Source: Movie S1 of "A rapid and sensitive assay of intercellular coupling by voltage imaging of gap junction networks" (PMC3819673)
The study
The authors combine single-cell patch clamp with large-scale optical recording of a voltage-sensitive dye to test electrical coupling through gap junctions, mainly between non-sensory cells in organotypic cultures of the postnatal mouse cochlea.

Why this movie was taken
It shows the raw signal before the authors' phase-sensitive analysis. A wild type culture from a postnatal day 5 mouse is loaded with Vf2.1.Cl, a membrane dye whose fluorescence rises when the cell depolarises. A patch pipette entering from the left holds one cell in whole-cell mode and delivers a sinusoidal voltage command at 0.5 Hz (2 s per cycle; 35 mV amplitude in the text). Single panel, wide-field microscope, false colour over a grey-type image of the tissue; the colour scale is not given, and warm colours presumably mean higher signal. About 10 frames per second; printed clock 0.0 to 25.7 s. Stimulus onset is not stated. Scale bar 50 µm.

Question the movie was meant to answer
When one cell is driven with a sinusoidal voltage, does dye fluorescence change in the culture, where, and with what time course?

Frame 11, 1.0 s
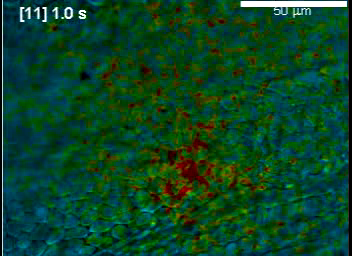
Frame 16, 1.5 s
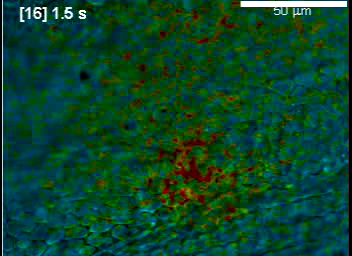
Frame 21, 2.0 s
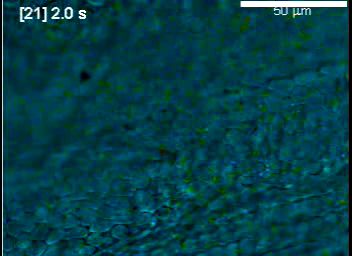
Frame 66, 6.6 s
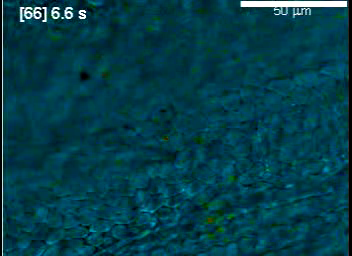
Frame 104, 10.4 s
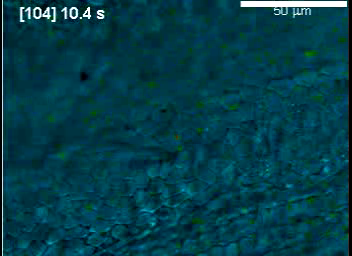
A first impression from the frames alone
Driven response is directional and uneven: distant tissue on one side follows the command more strongly than nearer polygonal and band cells. Frames 11, 15, 51, 73, 95, 131 and 153 show a fan of Vf2.1.Cl signal reaching from the core to the field edge on one side. Much of the striped band and many polygonal cells stay weaker at equal or shorter distance. In several cycles (frames 11 and 95) signal is stronger far out than just beyond the core. Passive spread in a uniform coupled sheet should only weaken with distance. Possible causes are a compartment border with few junctions, uncoupled hair cells lying in the band, current passing through a layer out of focus, or uneven dye loading. A step-like optical change adds to distant signal, but early cycles show the asymmetry while those steps fall near the troughs. Cell types are not identifiable here.

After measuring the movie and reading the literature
Voltage spreads unevenly from a driven cochlear cell
When one supporting cell in a young mouse cochlea is driven with a slow voltage wave, the optical response reaches farther on one side in this one culture, as the paper's own map of the same field also shows, but the raw movie disagrees with that map close to the cell and its brighter distant patch is probably optical.

First, what speaks against the finding. The test that would settle it, clamping a cell on each side of the seam with resting-dye normalisation, cannot be run on these movies. And close to the driven cell the raw movie shows no weakening past the seam: at 24-40 um the ridge side was stronger in only 1 of 12 cycles.

The authors drive one supporting cell of the postnatal mouse cochlea with a slow voltage wave and watch a voltage dye report its spread through gap junctions. I decoded the colours and fitted the drive frequency in every pixel. The map is far above other frequencies and repeats between even and odd cycles. Far out, the up-left side is stronger: at 40-56 um its amplitude is 0.22, against 0.08-0.11 along the band and on the polygonal side, ahead of all eight other bearings in 12 of 12 cycles. A local rise about 42 um out beats the nearer zone in 12 of 12 cycles along that bearing, but across the fan in only 8 of 12.

The most useful control is Movie S2. Its tissue image registers onto S1, so it shows the same field after the authors' processing, though from another recording and not another culture. There, signal is two- to four-fold lower past the seam in 6 of 6 frames, as Fig 5A prints. Fig 3A shows a similar reach into the ridge in one wild type and one Cx30 T5M image.

Two parts must be separated. The drop past the seam in S2 is best explained by weaker coupling across an anatomical border, perhaps with uncoupled hair cells; I put this at 60%, since raw S1 agrees only beyond about 32-40 um. The fan inside the ridge is different: both bearings lie on the same side, and the contrast falls from 2.3-fold in S1 to 1.2-fold in S2. The distant rise is below the near zone in 6 of 6 S2 frames, although above the saddle in 2 of 6. A passive sheet should have no second voltage peak. These two features are therefore most likely optical, cause unidentified. The core is saturated, and jumps every 21 frames look like video keyframes.

The paper plots the asymmetry without comment. Its uniform model was fitted along the coiling axis only, so the radial direction remains untested. Regional coupling differences are already known from dye studies. What is left is modest: a caution that the raw movie should not be read as a coupling map.

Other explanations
(1) Uniform coupled sheet, whole asymmetry from dye, focus or normalisation: about 25%. For: S1 and S2 disagree near the seam and correlate only moderately outside the core (r 0.37-0.56). Against: S2's edge follows the DIC seam, 6/6 frames.

(2) Uncoupled hair cells diluting signal past the seam: about 40% as a contributor, not exclusive of A. Hair cells are not identifiable here.

(3) Current through a deeper coupled layer surfacing far out: about 10% for the bump. Escapes the single-sheet argument; the bump's near loss in S2 speaks against it.

(4) Rectifying junctions: under 5%. Reported for Deiters' cells according to the review opened; not tested here.

(5) Video compression: explains the 21-frame jumps and may mute faint colour in textured tissue. Does not explain the bump (12/12 refreshed frames).

(6) Step-like light change: unlikely to set the map; trough levels are alike (0.026-0.035) and asymmetry is present in frames 1-100.

(7) Different sessions: S1 and S2 peaks differ by 17 pixels, about 8 um, so the focus, pipette or coupled state may differ. This limits every S1/S2 comparison.

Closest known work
PMC3819673 (opened; source) is nearest: Fig 5A plots the one-sided map of this same field and Fig 3A a similar one. It does not quantify the radial direction.
PMC4452565 (opened, passages; review): supporting-cell coupling and connexin make-up differ by region and age; cites Jagger & Forge 2006 on compartmentalised coupling (not opened). Dye transfer, largely mature tissue. Against a complete barrier: it notes free Lucifer Yellow passage between Deiters' cells at P8.
PMC3158073 (opened, passages): P5 cultures, calcein bleaching recovery; both ridges dye-coupled with different recovery. No voltage map.
PMC2605248 (opened, passages): mouse paired clamp and dye diffusion among Claudius and outer sulcus cells; glucose tracer weak in hair cell regions. No map across the border.
PMC2775161 (search abstract only): no direct electrical conductance between Deiters' and outer hair cells.
Left as new: only the measured disagreement between raw and processed maps of one field, and a radial comparison in that field.

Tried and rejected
A border as the cause of the whole fan: rejected, because the strongest S1 contrast (120 v 30 deg) lies on one side of the seam and shrinks from 2.3-fold to 1.2-fold in S2. Seam asymmetry in S1 at 24-40 um: came out against (1/12 cycles). Codec keyframes as cause of the bump: rejected (12/12 refreshed frames). Random noise: rejected (r=0.99). Travelling delay: none beyond 2.5 deg. Step-like brightening as cause of the asymmetry: rejected. S2 as an independent culture: rejected. First S2 profile failed on a misread scale bar, redone in a check. The seam line used in a check was drawn by eye on the DIC image. No search result gave another voltage map across this border.

